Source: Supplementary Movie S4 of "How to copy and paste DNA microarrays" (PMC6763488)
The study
The authors replicate DNA microarrays by solid-phase PCR, using a chip of tiny cavities to carry DNA from an original array to a new glass slide, and test the copies in label-free protein binding assays. No cells are involved.

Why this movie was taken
It records a binding assay with apo-dCas9 (Cas9 protein without guide RNA, unable to cut DNA). Left, labelled "Original": a spotted array of single-stranded DNA. Right, labelled "Copy": its copy, carrying double-stranded DNA; the copy slide is also coated all over with single-stranded primer. Two DNA sequences (89 and 103 bases) were spotted as a date and an institute name. Imaging is by SCORE (single colour reflectometry), with no fluorescent label; in the paper's colour scale, more yellow to red means a stronger binding signal. Solutions flow at 60 µl/min: buffer 300 s, BSA 300 s, buffer 300 s, apo-dCas9 (48 ng/µl) 400 s, buffer 900 s. Injections are marked in the video. Frame interval and scale are not stated.

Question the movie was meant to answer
Does the signal change on each array and its background during the injections, and how do the two arrays compare?

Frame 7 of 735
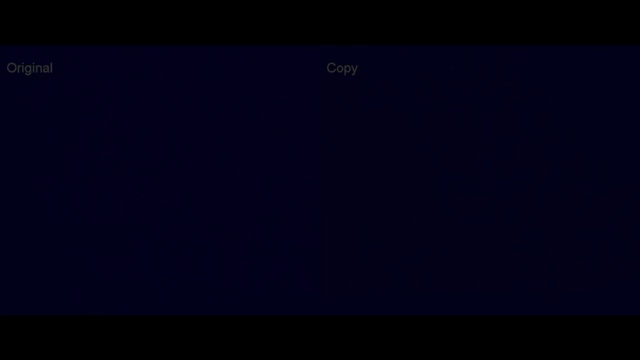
Two DNA-bearing glass surfaces face the flowing solution, with no cells and no label. The original carries spots of single-stranded DNA, in two sequences arranged as a date and an institute name. The copy carries the same sequences as double-stranded DNA, on a lawn of single-stranded primer that covers the whole slide. In reflectometry, protein settling on a surface thickens the molecular layer and changes the reflected light, so signal reports bound mass.

BSA comes before apo-dCas9 in the protocol. It is acidic and should be repelled by the DNA backbone, so it tests for nonspecific sticking. Apo-dCas9 is used at about 0.3 µM if its mass is near 160 kDa. In other work, Cas9 without guide RNA binds and slides along DNA without regard to sequence [PMC5681550], probably through positively charged surfaces that contact the backbone. It could therefore bind both spots and, on the copy, the primer lawn, which would probably raise the background and lower spot contrast.

At present neither array shows binding: no spots or lettering emerge on either side, even after brightening, as expected in buffer. Which buffer step this is cannot be told; the companion thrombin movie starts shortly before its first marked injection and shows no BSA step, so this one may also skip the opening of the protocol. The immobilised DNA itself gives no visible pattern because signal is measured relative to a reference picture. The frame is nearly black, possibly a video fade-in, and its blocky patches are compression, so slight differences between the slides cannot be interpreted.

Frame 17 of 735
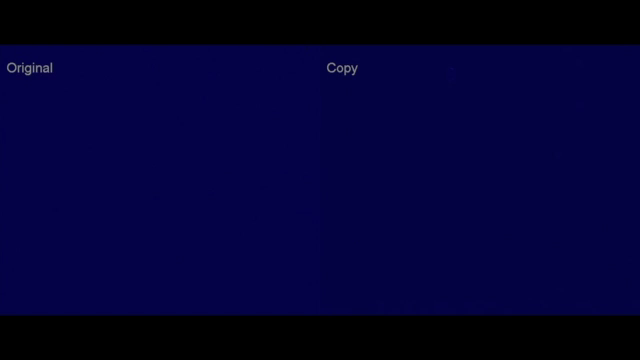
Neither DNA surface has gained detectable protein. Spots and surroundings still read alike on both arrays, so no date or institute name stands out, as expected while only buffer flows. No injection is marked yet.

The overall brightening is not binding: the printed labels brighten in step with both slides, which supports the earlier guess of a video fade-in. Adsorbing protein would change the slides but leave the lettering alone.

The original is slightly brighter than the copy, but this does not show that more mass sits on single-stranded DNA, because the offset is uniform, small beside the fade and present before any protein has been marked as added. Encoding of a fading picture could produce it, so it is not yet evidence even of different baselines. A small, stationary mark on the copy is probably a flaw in the surface or its coating. The flat state gives a reference: later spot signal would point to binding at the printed DNA, while a uniform rise on the copy could include its primer lawn.

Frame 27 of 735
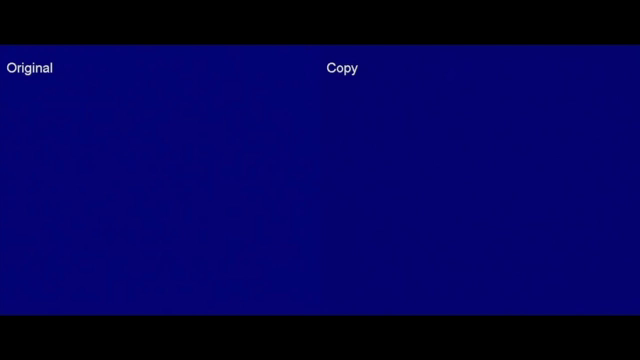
Both DNA surfaces are still at their starting state, with no detectable protein on the printed single-stranded DNA, the double-stranded copy or the copy's primer lawn. No spots separate from their surroundings and no injection is marked, as expected if only buffer is flowing. The slides and their printed labels continue to brighten together, so this is still the video fade-in and not mass gain.

The original stays slightly and evenly brighter than the copy, but the gap does not grow as the picture brightens, whereas a real difference between the slides should be scaled up with the fade. It is therefore probably an encoding offset and says nothing about binding.

The mark on the copy, which I called a probable surface flaw, is now less certain: it stays in place but almost disappears as the picture brightens, whereas a real flaw should become clearer, so compression may have exaggerated it. Binding strength on the two arrays cannot yet be compared.

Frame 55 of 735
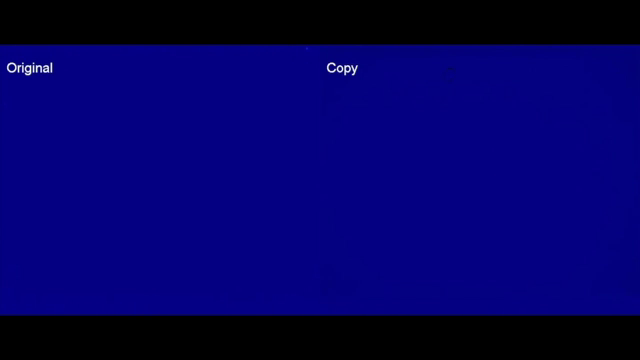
Neither the single-stranded DNA of the original nor the double-stranded DNA of the copy has visibly captured protein: no lettering separates from its surroundings and no injection is marked, so both slides are probably still in buffer.

The fade-in finishes early in this interval: both slides and their printed labels brighten a little further and level off together by about frame 33, and from then the two slides read the same. The equal level shows no difference in bound mass between them before protein arrives.

Both surfaces now sit at what looks like the bottom of the signal scale, so very small mass changes, or losses, could go unseen. A small dark mark near the top of the copy and faint unevenness toward its edges may be coating or optical irregularities; they do not follow the printed DNA. The two arrays thus enter the protein steps from a similar displayed baseline.

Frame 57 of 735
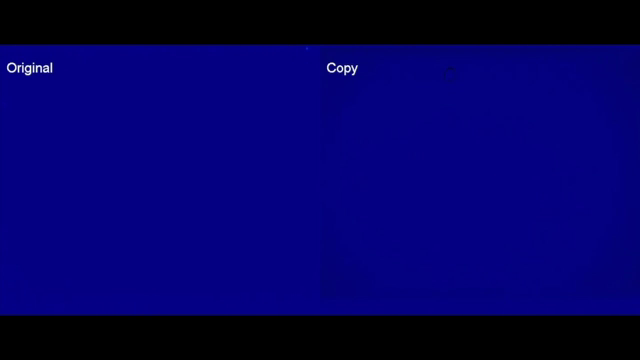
Neither array has visibly bound protein: no date or institute name emerges from the single-stranded DNA of the original or the double-stranded DNA of the copy, and no injection is marked, so both are probably still in buffer.

The only change is on the copy, whose edges and corners dim slightly over these two frames, leaving a broad, rounded central area unchanged, while the original stays even. Bound protein should raise the signal, and binding to DNA should follow the spots or the slide-wide primer lawn, so this rounded pattern does not look like binding. Loss of primer at the rim is possible, but uneven illumination, baseline drift or video encoding is likelier.

The rim is now darker than what I called the bottom of the signal scale, so either that was not the floor or this dimming is not measured signal. Later background changes on the copy are best judged near its centre.

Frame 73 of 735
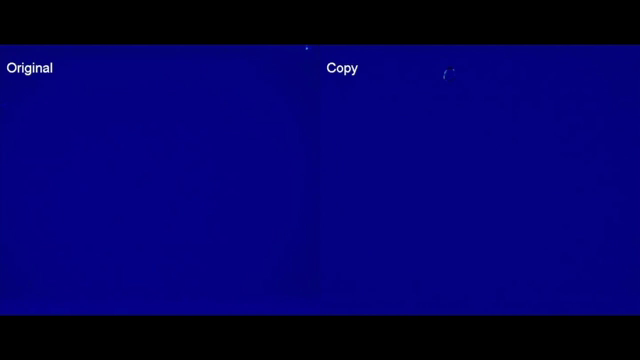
Neither the single-stranded DNA of the original nor the double-stranded DNA and primer lawn of the copy visibly binds protein: no lettering emerges and no injection is marked, so buffer is probably still flowing.

The copy's rim dims further and then recovers, while the original dims in a similar rounded pattern and partly recovers. My earlier suggestion of primer loss is therefore unlikely: buffer would not replace lost primer, and the original shows the same shading. Fluctuating illumination or baseline drift fits better, with the different timing perhaps reflecting separate recordings.

The mark near the top of the copy resolves into a small, fixed ring whose edge turns from dark to partly bright, so a real flaw or trapped particle or bubble is again likely. It and the brightening speck at the original's upper edge are too localised to represent binding across the printed DNA.

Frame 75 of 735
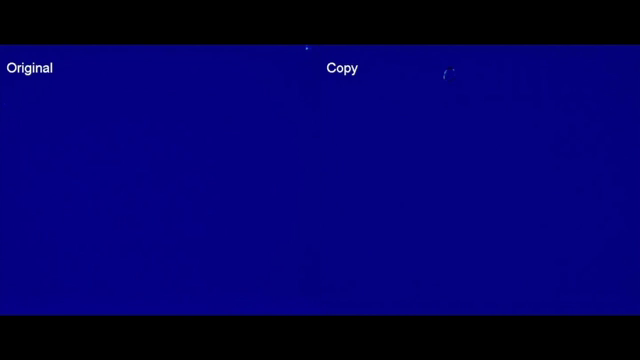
Neither DNA surface visibly gains protein over these two frames. The single-stranded spots on the original and the double-stranded spots on the copy still do not separate from their surroundings, the copy's primer lawn shows no general rise, and no injection is marked, so buffer is probably still flowing.

The shading along the original's edge next to the copy softens slightly, while the copy's far edge looks a little uneven again. These shifts are no larger than the flicker between neighbouring frames, so they are not evidence of mass arriving at or leaving the DNA. They add little to the earlier choice between illumination, drift and video encoding. The ring on the copy and the speck on the original stay in place, consistent with local flaws or trapped material.

This quiet period gives the noise level that any protein response must exceed. It cannot yet show how well either array binds.

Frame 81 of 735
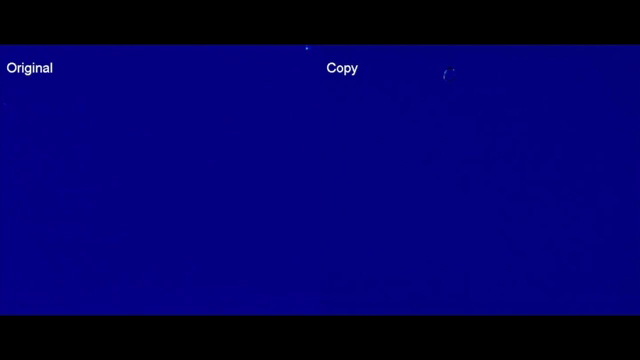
Neither array visibly gains protein. The single-stranded DNA of the original and the double-stranded DNA of the copy still do not stand out from their surroundings, the copy's primer lawn shows no lasting rise, and no injection is marked, so buffer is probably still flowing.

The original's faint rounded shading has evened out, while weak unevenness shifts about on the copy. These patches rearrange from frame to frame in blocks and ignore the printed layout, so video encoding of tiny baseline differences now seems likelier than the fluctuating illumination I favoured at frame 73. Adsorbed protein should instead build up and persist.

The stable baseline suggests that buffer strips no large amount of DNA or primer from either slide, although small losses could be hidden near the bottom of the displayed scale.

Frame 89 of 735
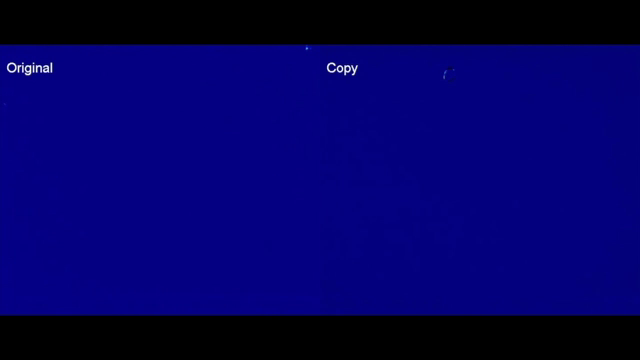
Neither DNA surface has visibly captured protein. The single-stranded spots on the original and the double-stranded spots on the copy remain indistinguishable from their surroundings, and no injection is marked, so buffer is probably still flowing.

The copy dims very slightly, most on the side away from the original. The faint lighter patches from its centre toward the original are probably places that have not dimmed as far, rather than places gaining mass. They are blocky, ignore the printed layout and are no stronger than earlier flicker, so they do not show protein building up on the primer lawn. A slow downward baseline drift on the copy, broken into blocks by video encoding, fits best, since the original hardly changes. Slow loss of loosely held material from the copy's coating is also possible, but a signal this close to the bottom of the scale cannot show it.

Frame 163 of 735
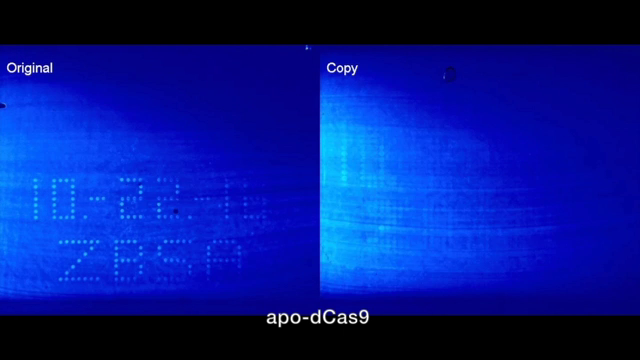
Apo-dCas9 solution is reaching both slides, and the protein is probably beginning to bind DNA. Its injection is marked from frame 107. Signal first lifts at one edge of each slide about 20 to 25 frames later, presumably the time to travel through the tubing, then climbs steeply, spreading across each slide with streaks along the flow. The lagging margins fit slower flow near the channel walls; capture upstream could also delay the front.

On the original, the background rises first and the single-stranded spots stand out from it from about frame 151, beginning with the date's first digits, until date and institute name are largely readable. The background could come from nonspecific adsorption or the solution's refractive index; the wash should distinguish these. The copy's background rises higher near the inlet and only a few spot columns show faintly, consistent with apo-dCas9 binding the primer lawn and masking the double-stranded spots.

This is the first injection the movie marks, so the quiet period before it was probably the buffer wash after BSA. The movie therefore cannot show whether BSA stuck to either surface.

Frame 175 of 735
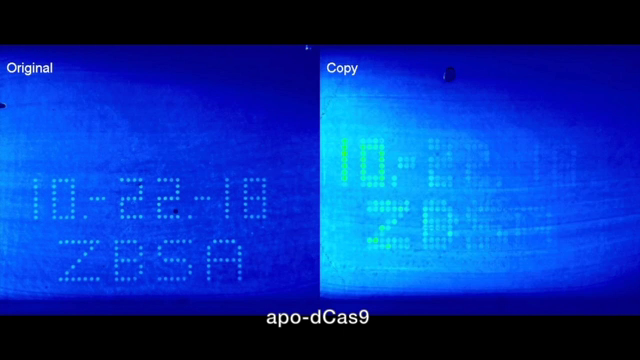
Apo-dCas9 is now loading onto the copy's double-stranded DNA, and the printed spots there rise above the primer lawn. The date's first digits appear first and become the strongest signal on either slide. The Z and B follow, with later characters only faint. At each place the background rises before the spots stand out, so my earlier idea that the lawn masks the spots holds only briefly. Probably supply limits capture at first, so lawn and spots gain mass at similar rates; the spots, with longer DNA and more binding sites, then keep filling as the lawn slows.

On the original, the last characters catch up, completing date and name, while the inlet-side spots and background barely climb, suggesting that sparser single-stranded DNA is near a plateau. The copy's longer inlet-to-outlet lag supports depletion of protein by upstream DNA. Its stronger signal need not mean higher affinity for double-stranded DNA, because DNA amount and spot size also differ.

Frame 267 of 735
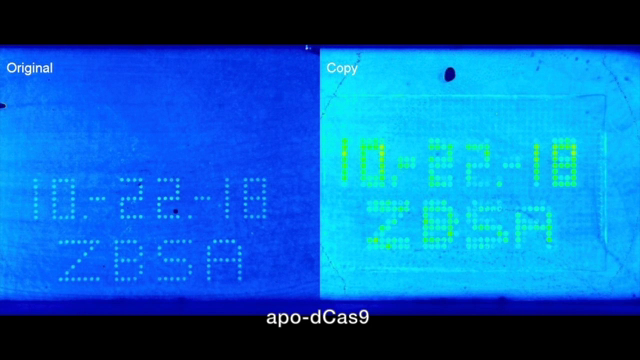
Apo-dCas9 completes its fast loading of the copy and goes over to a slower phase. The front crosses the primer lawn, and the outlet-side double-stranded spots fill quickly, with the final 18 rising from barely visible to as strong as the first digits by about frame 221. After that the spots' height above the lawn still grows, but only by about a tenth up to frame 267, while the lawn at the far upper margin catches up. This supports upstream depletion and slow flow at the wall as causes of the earlier lag. The middle 22 stays weaker than both ends although the protein has long passed it, so spot differences more likely reflect uneven DNA yield between cavities than protein supply.

The protein also reveals a rectangle holding a faint lattice of dots, probably the footprint of the cavity chip, where contact or PCR altered the lawn. Dark cracks probably mark missing coating.

On the original, the single-stranded spots keep the same height above their background, as expected if they are nearly full, while spots and background lift together. The dark margin beyond the channel lifts at the same time, so much of that shared rise is probably baseline drift. The copy carries more signal on both spots and background, but levelling could mean filled sites or balanced binding and release; the wash will help distinguish them.

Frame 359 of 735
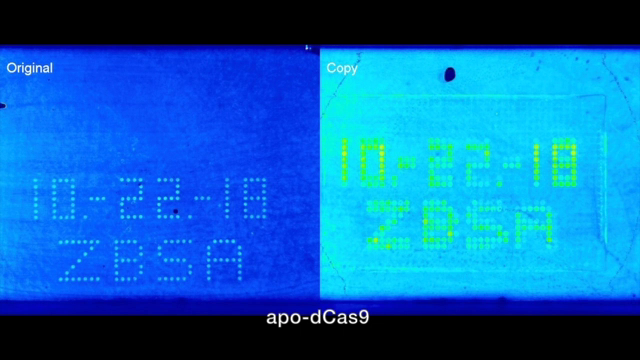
Apo-dCas9 keeps accumulating on the copy through the slow phase. The double-stranded spots climb steadily and their height above the primer lawn grows by about a quarter on the displayed scale: more spots in the 10, the 18, and the Z and B approach the strongest signal on the slide, and the weak 22 strengthens too. The lawn rises much less, most clearly near the inlet. This slow phase after rapid filling probably reflects crowding. Apo-dCas9 can bind almost anywhere along DNA, so early molecules leave gaps too small for newcomers, and later gain depends on rearrangement, deeper access or protein-protein contacts. The lawn, with shorter DNA, would have less room for this.

The original's single-stranded spots stay nearly constant. Its background dims very slightly, and the dark margin beyond its channel dims by at least as much, so baseline drift is likelier than protein leaving. On the copy that margin lifts only a little, far less than the spots, so drift cannot explain the spots' gain, though it could supply part of the lawn's. The label still reads apo-dCas9, so retention after protein removal remains untested.

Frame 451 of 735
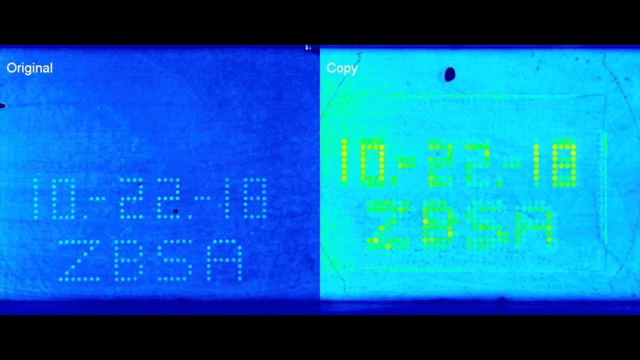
Apo-dCas9 is still building up on the copy as its injection ends: the label fades from about frame 393 and is gone by frame 405, presumably the switch to buffer. The double-stranded spots rise before and after this point with no clear break, and over the whole interval their height above the lawn grows by about a fifth, with more of the 10 and 18 reaching the strongest signal so far. The original's single-stranded spots persist with little change. If buffer arrives with a lag like the protein's, about 20 to 25 frames, it has probably reached the slides by now. The absence of a sudden drop on either slide then argues that the background is mostly adsorbed protein rather than the refractive index of the solution.

Continued gain after the label goes needs a source. Protein trailing out of the tubing and channel could supply it for a while, and protein already on the lawn could move onto longer DNA in the spots; the movie cannot separate these. Baseline drift is real but small here: the dark margins beyond the channels lift slightly on both slides, enough to account for the original's small background rise and about half of the lawn's, but not for the spots. A longer wash should test retention.

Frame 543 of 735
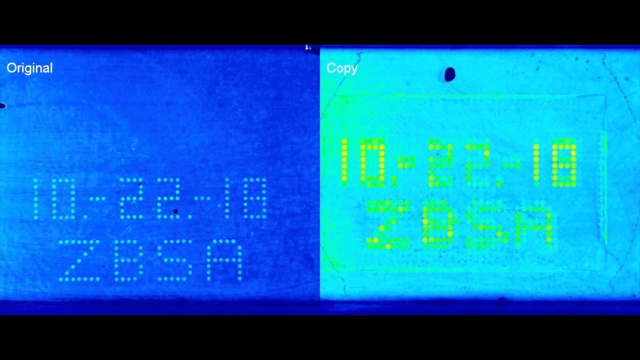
Apo-dCas9 stays on the DNA through what is probably the buffer wash, and the copy's double-stranded spots even keep gaining slowly. Their height above the primer lawn grows by about another tenth, while the lawn and the original's single-stranded spots change little. If the apo-dCas9 label lasted the full 400 s, each frame spans about 1.3 s, so roughly 190 s have passed since it disappeared. By then flowing buffer should have cleared most free protein, which strengthens the reading that the copy's high background is protein adsorbed on the lawn and not a solution effect.

Such retention need not mean tight individual bonds. In other work, Cas9 without guide RNA binds DNA nonspecifically and slides along it [PMC5681550], and it leaves quickly when competitors such as heparin are added. Here, plain buffer offers no competitor, and dense DNA probably recaptures molecules that let go.

Baseline drift does not explain the spots' gain, because the dark margin beyond the channel falls slightly over the same time. Slow transfer of protein from lawn to spots, traces of protein still arriving, or a slow change in the bound layer remain possible. The gain could also hide a small release.

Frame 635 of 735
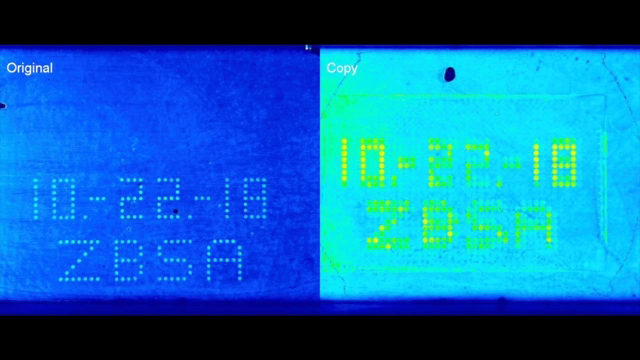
Apo-dCas9 remains on the DNA of both arrays through another stretch of the probable wash, about 120 s at the 1.3 s per frame guessed earlier, or roughly 310 s since its label disappeared. The copy's double-stranded spots gain a last few percent above the primer lawn and level off by about frame 605. The original's single-stranded spots hold their signal. A level that neither rises nor falls is what slow net release would give, with dense DNA probably recapturing protein that lets go.

The original's background away from the inlet, mostly above the printed date, dims slightly, more clearly from about frame 604, while the spots stay distinct. Weakly adsorbed protein could be leaving the unprinted surface, but fresh buffer should strip the inlet side first, and that side stays brighter. The dark margin beyond the channel dims by a similar amount and the same background also dipped and recovered earlier, so baseline drift is likelier. The spots' height above their surroundings is the better measure of retention, and it does not fall on either array.

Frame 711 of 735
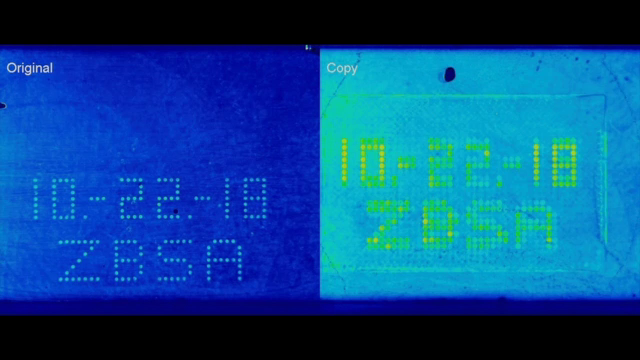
Apo-dCas9 still occupies the DNA on both arrays, but the copy's signal now declines after levelling off. Up to about frame 698, the primer lawn dims gradually and fewer spots in the date, Z and B stay near the strongest signal. Most of this is probably downward baseline drift, because the dark margin beyond the channel, which caught almost no protein, falls nearly as far as the lawn. Relative to the lawn, the copy's spots lose only about 4 percent of their height, mostly in the weaker characters, so any net release from the double-stranded DNA is small. The original's single-stranded spots remain distinct. Its background, chiefly toward the outlet, sinks more than either the spots or the margin, so some weakly held protein may be leaving the unprinted surface, although uneven drift could look the same.

The much larger drop by frame 711 is not release: the printed labels dim along with both slides from about frame 707, as in a video fade-out.

Both arrays therefore keep most of their protein to the last full-brightness frame. By the guessed 1.3 s per frame, only about 400 s of wash had passed before the fade, so the movie may not show the full 900 s.

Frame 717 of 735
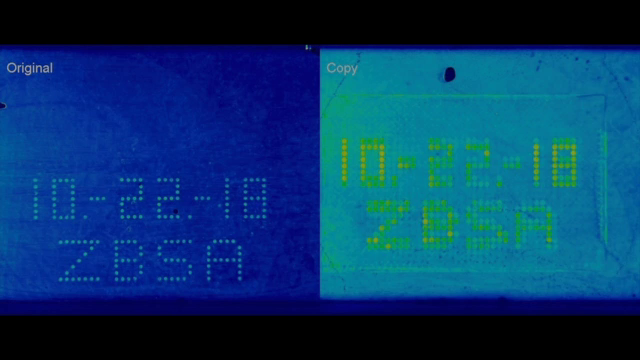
Apo-dCas9 very probably still sits on the DNA of both arrays, and nothing here shows it leaving. Both slides darken steadily together with their printed labels, so the video fade-out noted at frame 711 is continuing. Real loss of protein would move spots down the signal scale. Instead, the strongest double-stranded spots on the copy, in the 10, the 18, the Z and the B, keep their rank above weaker spots and the primer lawn, and the original's single-stranded spots stay distinct from their surroundings.

The fade would hide any small release, so these frames cannot settle whether the slight decline on the copy before it was dissociation or baseline drift. The last full-brightness frames therefore remain the fair comparison: both arrays retained a readable pattern, with more bound mass on the copy's spots and a much higher background, probably from apo-dCas9 on its primer lawn.

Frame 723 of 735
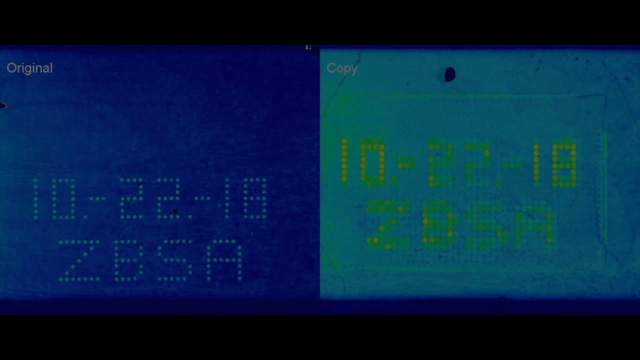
Apo-dCas9 shows no visible release from either array. Both slides and their printed labels keep darkening together, so this is still the video fade-out. The original's single-stranded spots remain distinct, and the copy's double-stranded spots keep their order, with the 10 and 18 strongest and parts of the 22, especially its second 2, and the S weak.

That surviving pattern refines my frame 717 comparison. The copy's spots carry more total signal, but part of it probably comes from primer within and around them, so the double-stranded DNA's own share is closer to the rise above the lawn. That rise is large in the 10 and 18 but small in parts of the 22 and S, whereas the original's spots stand fairly evenly above a low background. Uneven DNA yield between cavities during copying remains the likeliest cause, although the movie does not measure DNA amount directly.

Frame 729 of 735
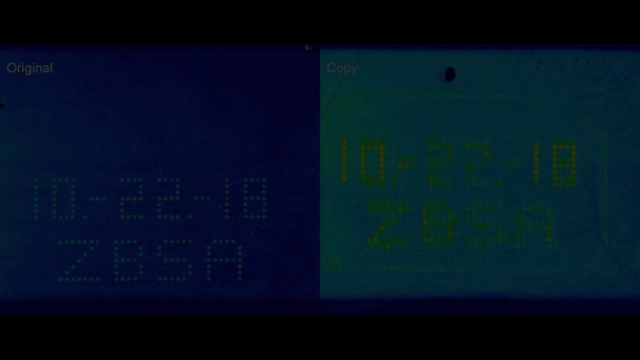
Apo-dCas9 shows no visible release from the DNA of either array. Both slides and their printed labels darken together, so the video fade-out continues. The original's single-stranded spots stay faintly readable, and the copy's double-stranded spots keep their order above the lawn, with the 10 and 18 strongest.

The bound protein also refines my idea of uneven DNA yield between cavities. On the copy, weaker spots sit one row above the horizontal bars of the 8 and above the top of the A, as if each bar had a faint echo. Such a regular offset suggests that some template entered the neighbouring cavity, perhaps because the chip's grid was not aligned with the original spots or because DNA leaked between cavities before or during PCR. Random differences in amplification would not repeat this way, although they may still explain the weak 22 and S. The movie does not show the copying step, so this remains a guess.

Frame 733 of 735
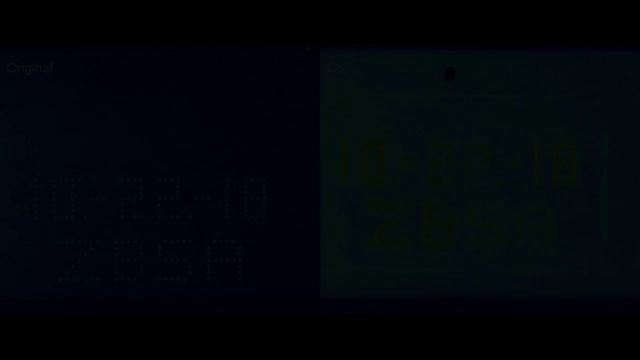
Apo-dCas9 shows no visible release from either array as the video fades almost to black. The original's single-stranded spots can still be read, and on the copy the 10 and 18 remain strongest above the primer lawn. The patchier lawn and blurred spots come from compression of a very dark picture, so they add nothing about binding.

Just before this, the bound protein supports my guess that template was shared between neighbouring cavities. The last dash is a single row on the original but a strong row with a fainter one above it on the copy. The last 1 is strong along its length but weak at both ends, as expected if inner cavities received DNA from two original spots and end cavities from only one. The weak 22 still needs another cause, such as uneven amplification.

The movie therefore ends with apo-dCas9 on both arrays, and with more signal but a higher background on the copy.

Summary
Apo-dCas9 bound the printed DNA on both slides, and reflectometry showed it as added mass. Both surfaces were flat until its label appeared at frame 107, and signal rose from about frames 125 to 131, starting at one side, the probable inlet. By frame 175 the original's single-stranded spots were fully readable and nearly at plateau. On the copy, the primer lawn rose first at each place. The double-stranded spots then rose above it, and the last ones, at the outlet side, matched the first by about frame 221. They kept climbing slowly, roughly doubling their height above the lawn on the displayed scale by about frame 605, while the lawn gained far less.

The label faded out between frames 393 and 405. If it lasted the full 400 s, each frame spans about 1.3 s. The copy's spots went on gaining for a while after that, levelled off, and declined slightly up to frame 698, mostly with the baseline. Without guide RNA, the protein probably contacts the DNA backbone with little regard to sequence, and dense DNA may recapture molecules that let go. The dimming from frame 707 is a video fade.

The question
Partly answered. Apo-dCas9 raised signal on spots and background of both arrays (frames 163 to 267), and most remained afterwards (frame 635). The copy reproduced the readable date and name, with stronger total spot signal, a much higher background and less even spots. Its background probably reflects apo-dCas9 on the primer lawn. In the companion thrombin movie, the copy's background stays low during thrombin and both antibodies, so the high background here is not what every protein does; no primer-free copy is shown.

The BSA response is not answered: no BSA label appears, and the movie starts only about 140 s before apo-dCas9, probably in the buffer wash after BSA. Stronger signal on the copy does not prove higher affinity for double-stranded DNA, because DNA amount, spot size and surrounding primer also differ.

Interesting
First, many characters on the copy carry an extra, often weaker row or end spot beside the strong ones (frame 635). The copy in the companion thrombin movie shows the same extra spots and much the same weak places, so they belong to the copied DNA and not to how apo-dCas9 binds. Neighbouring cavities may have shared template, through misalignment with the original spots or leakage, which has been reported for similar cavity chips [PMC7113318]. I am fairly sure of sharing, less sure how. Copying with the chip deliberately shifted, or using differently labelled templates in adjacent spots, would test it.

Second, spots and lawn load first near the inlet and later downstream. The first and last digits fill about 10 frames apart on the original and about 20 on the copy (frames 151 to 199). The copy's abundant DNA may deplete protein upstream, so early rates would reflect supply more than affinity. I am fairly sure that supply matters, less sure about depletion. Changing the flow rate, reversing flow or removing the lawn would test it.

Third, the copy's spots keep gaining on the lawn long after the front has passed and even after the label ends (frames 221 to 605). Baseline drift, judged from the dark margins beyond the channels, is real but much too small to explain it. Crowding with slow rearrangement, transfer of protein from lawn to spots, or protein trailing out of the tubing could; I am fairly sure of the gain and unsure of its cause. Several concentrations, a sharper switch to buffer, and a wash with heparin or free DNA would separate them.

